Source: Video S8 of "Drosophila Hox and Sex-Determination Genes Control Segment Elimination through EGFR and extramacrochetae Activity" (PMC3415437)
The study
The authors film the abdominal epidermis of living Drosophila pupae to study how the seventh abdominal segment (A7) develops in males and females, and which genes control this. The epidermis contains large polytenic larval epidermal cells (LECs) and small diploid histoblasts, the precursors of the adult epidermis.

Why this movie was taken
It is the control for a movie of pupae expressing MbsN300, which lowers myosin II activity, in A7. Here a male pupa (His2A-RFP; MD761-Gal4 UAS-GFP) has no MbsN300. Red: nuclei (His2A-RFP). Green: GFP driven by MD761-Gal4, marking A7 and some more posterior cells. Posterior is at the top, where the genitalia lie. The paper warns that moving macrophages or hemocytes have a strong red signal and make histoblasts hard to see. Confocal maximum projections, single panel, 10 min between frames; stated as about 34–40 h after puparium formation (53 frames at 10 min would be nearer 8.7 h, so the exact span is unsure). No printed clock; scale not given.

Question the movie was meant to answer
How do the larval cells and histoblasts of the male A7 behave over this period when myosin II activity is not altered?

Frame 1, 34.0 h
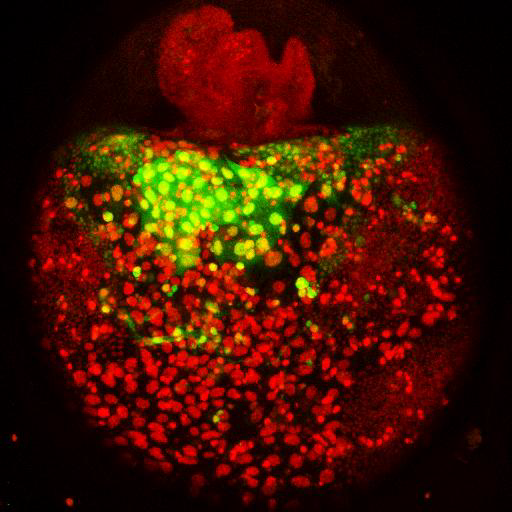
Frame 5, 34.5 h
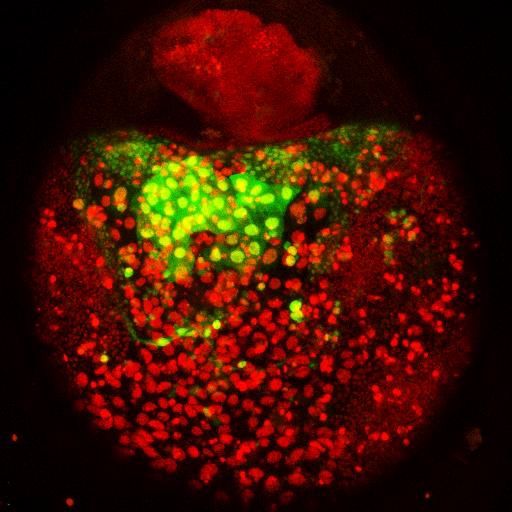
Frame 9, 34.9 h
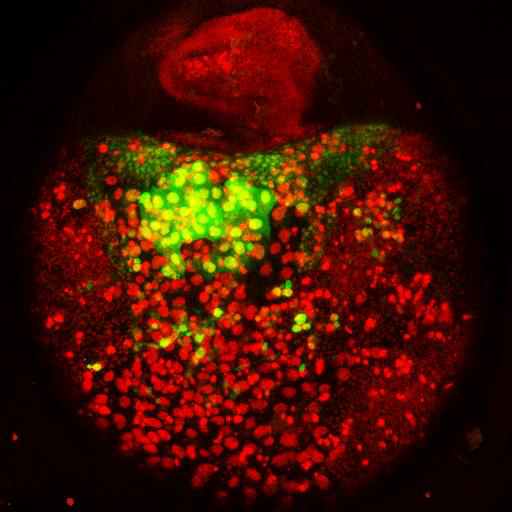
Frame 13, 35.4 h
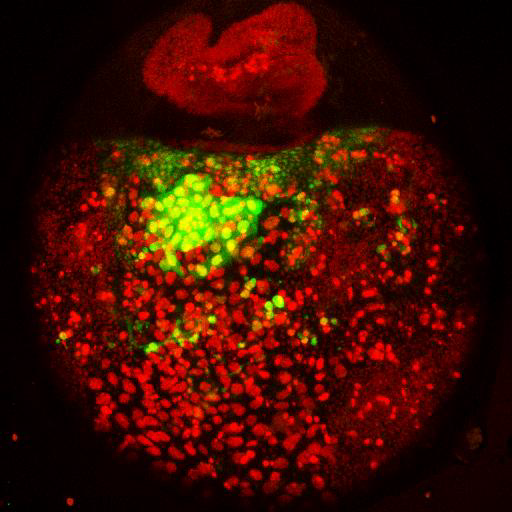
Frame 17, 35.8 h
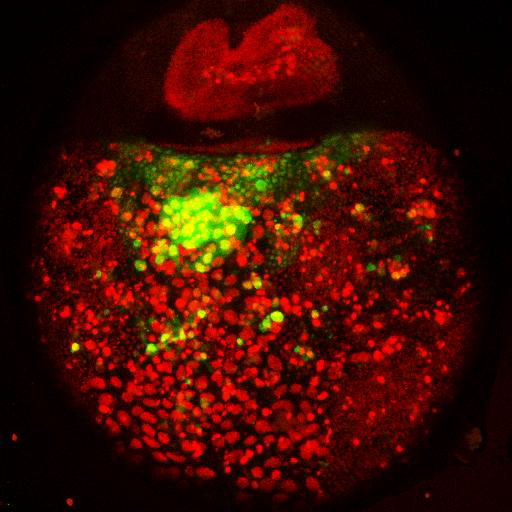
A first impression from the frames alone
A7 larval contraction and narrowing are fastest while the terminalia reshape, and both slow at about the same time. Seen: the GFP-bright LEC sheet loses most of its area, and A7 most of its width along the genital border, between about 34.0 and 36.3 h. The genital outline changes strongly over the same time. The island then nearly pauses around 36.2 h and later shrinks more slowly, as the terminalia settle. The sheet also contracts unevenly, with one lateral tip pulling in early and its margin becoming a smooth concave arc. Known: male terminalia rotate in one direction and finish around this stage. Inference: shear or drag from the rotating terminalia, or a shared hormonal clock, may set the pace and asymmetry of A7 contraction. Alternatively, A7 contraction could lead and help reshape its border. One pupa cannot separate coincidence from coupling, and tilt could add to the asymmetry.

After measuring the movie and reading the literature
Larval patch keeps shrinking as genitalia stop turning
In one male fly pupa, the patch of larval skin cells next to the rotating genitalia did not lose area at a lower proportional rate as the rotation came to a stop; only the tissue rim beside the genitalia slowed at roughly that time, and it closed in from both sides rather than being dragged round.

What cannot be tested comes first: none of the five opened movies blocks or reverses rotation, so coupling is untested, and the control is one pupa.

Male fly terminalia turn a full circle in the pupa while the adjoining seventh abdominal segment is removed. The first reader saw both run fast and slow together, and proposed drag or a shared clock.

The rotation is real. Landmarks cross the genital face at 4-7 px/frame to about frame 20 and rest by frames 25-28. The larval sheet loses absolute area fast, then slowly. Much of this follows from having less sheet left: absolute loss tracks area (0.88), whereas genital speed correlates with fractional loss at only 0.17. As the genitalia come to rest, in frames 25-30, fractional shrinkage is higher than in frames 1-14 at 10 of 10 threshold settings. In frames 14-25 it is higher at 7 and lower at 3. So the sheet does not slow proportionally with the genitalia up to frame 30.

After frame 30 my measures disagree. A fixed threshold gives about 0.21/h for frames 25-53, but 4 of 4 relative thresholds show no further shrinkage. A late slowdown is not excluded.

One part of the observation survives. The A7 rim beside the genitalia narrows at 0.12-0.14/h and then at 0.02-0.07/h, at 5 of 5 thresholds. Its sides converge, the right one against the rotation, and are nearly still at frames 17-20 while the genitalia still turn at 4.2 px/frame. One-way drag would not do this. An early flow map hinted at drag; border-aligned tracking did not uphold it. Asymmetry is not robust, and tilt may add to the narrowing.

In one MbsN300 pupa the genitalia hardly move while its sheet shrinks at 0.22-0.26/h, but it may be past rotation and has lowered myosin. In S2, S3 and S5, A7 loss again overlaps loosely with settling genitalia; S2 and S3 are described as one pupa. Fig 4 stills show A7 loss after the genitalia reach near-final orientation, and, in an emc mutant, similar orientation with A7 retained.

The source already reports the overlap. Rotation ending at 36-38 h and turning autonomously is published, as are larval cell constriction and midline movement elsewhere. I infer two programmes in the same hours (0.65). Only the timing of the rim is left as new, in one pupa.

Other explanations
1. Drag or shear from rotation sets A7 pace and asymmetry. For: first flow map showed rightward motion in all columns at y150-170; central rim drifts +0.5 to +1.2 px/frame in 3 of the first 4 blocks, +0.1 in the other. Against: border-aligned tracking gives +4/-4 convergence 3-12 px below the border; the right rim moves against rotation; the rim is nearly still while genitalia turn. Test needed, not available: blocked or reversed rotation. About 0.07.
2. Rim closure helps to drive or stop rotation. For: the rim stops about 4-8 frames earlier. Against: caudal tissue rotates ex vivo and A8a Myo-II drives it (PMC4682055). About 0.05.
3. Tilt, curvature and GFP dimming make much of the measured slowing of rim or sheet. For: checks, and relative against fixed thresholds disagree after f30. Against: tracked rim features converge too. About 0.13.
4. A common signal slows both, with the sheet lagging until about f30. For: relative thresholds plateau after f30; A6 right-side red tracks also slow after f24, though hemocytes contaminate them. Against: fixed threshold keeps falling. About 0.10.
MbsN300 caveat: that pupa may be past rotation or arrested, and its myosin is lowered.

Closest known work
Nearest: PMC3415437 (source; opened by passages and 4 figures). Same: A7 loss and rotation overlap and rotation ends in this period. Differs: no rates, no rim analysis.
PMC4682055 (opened by passages): rotation from about 24 to 36-38 h APF, autonomous ex vivo, A8a Myo-II; A7 modelled as immobile. Differs: A7 LEC removal is not the subject; here the A7 rim converges but shows no convincing circumferential drag.
PMC7132776 and PMC3314956 (opened by passages): LECs migrate, constrict and die, and move to the dorsal midline, in anterior segments away from the genitalia.
PMC10937369 (opened for 'rotat'): nothing on A7 coupling in those passages.
PMC5516087, PMC6338758: listing only.
Left as new: only the rim-before-rotation timing, in 1 pupa.

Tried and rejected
- My first claim, that the sheet goes on shrinking at an undiminished fractional rate to the end: withdrawn. Relative thresholds give about zero after f30; the claim is kept only to f30.
- Absolute area loss as the rate: it follows remaining area (0.88).
- Rotational shear of A7: first flow map not upheld by border-aligned tracking or rim velocities.
- Half-maximum width of the island: 0.16, 0.10, -0.11/h at one row band and -0.16, 0.19, 0.25/h at the other; too noisy.
- Drift or duplicated frames: debris stable to f31, frame difference never zero.
- Median optical flow for MbsN300 genitalia (0.8-2.6 px/frame): noise-dominated, replaced by patch tracking.
- S2: A7-region bright GFP area falls 13,704 to 6,534 px by f29 and then levels, as genital lag-3 similarity rises from 0.66 to 0.92 by f41. This overlap favours the reader, but hemocytes are included in the area and the remaining strip cannot show a rate.

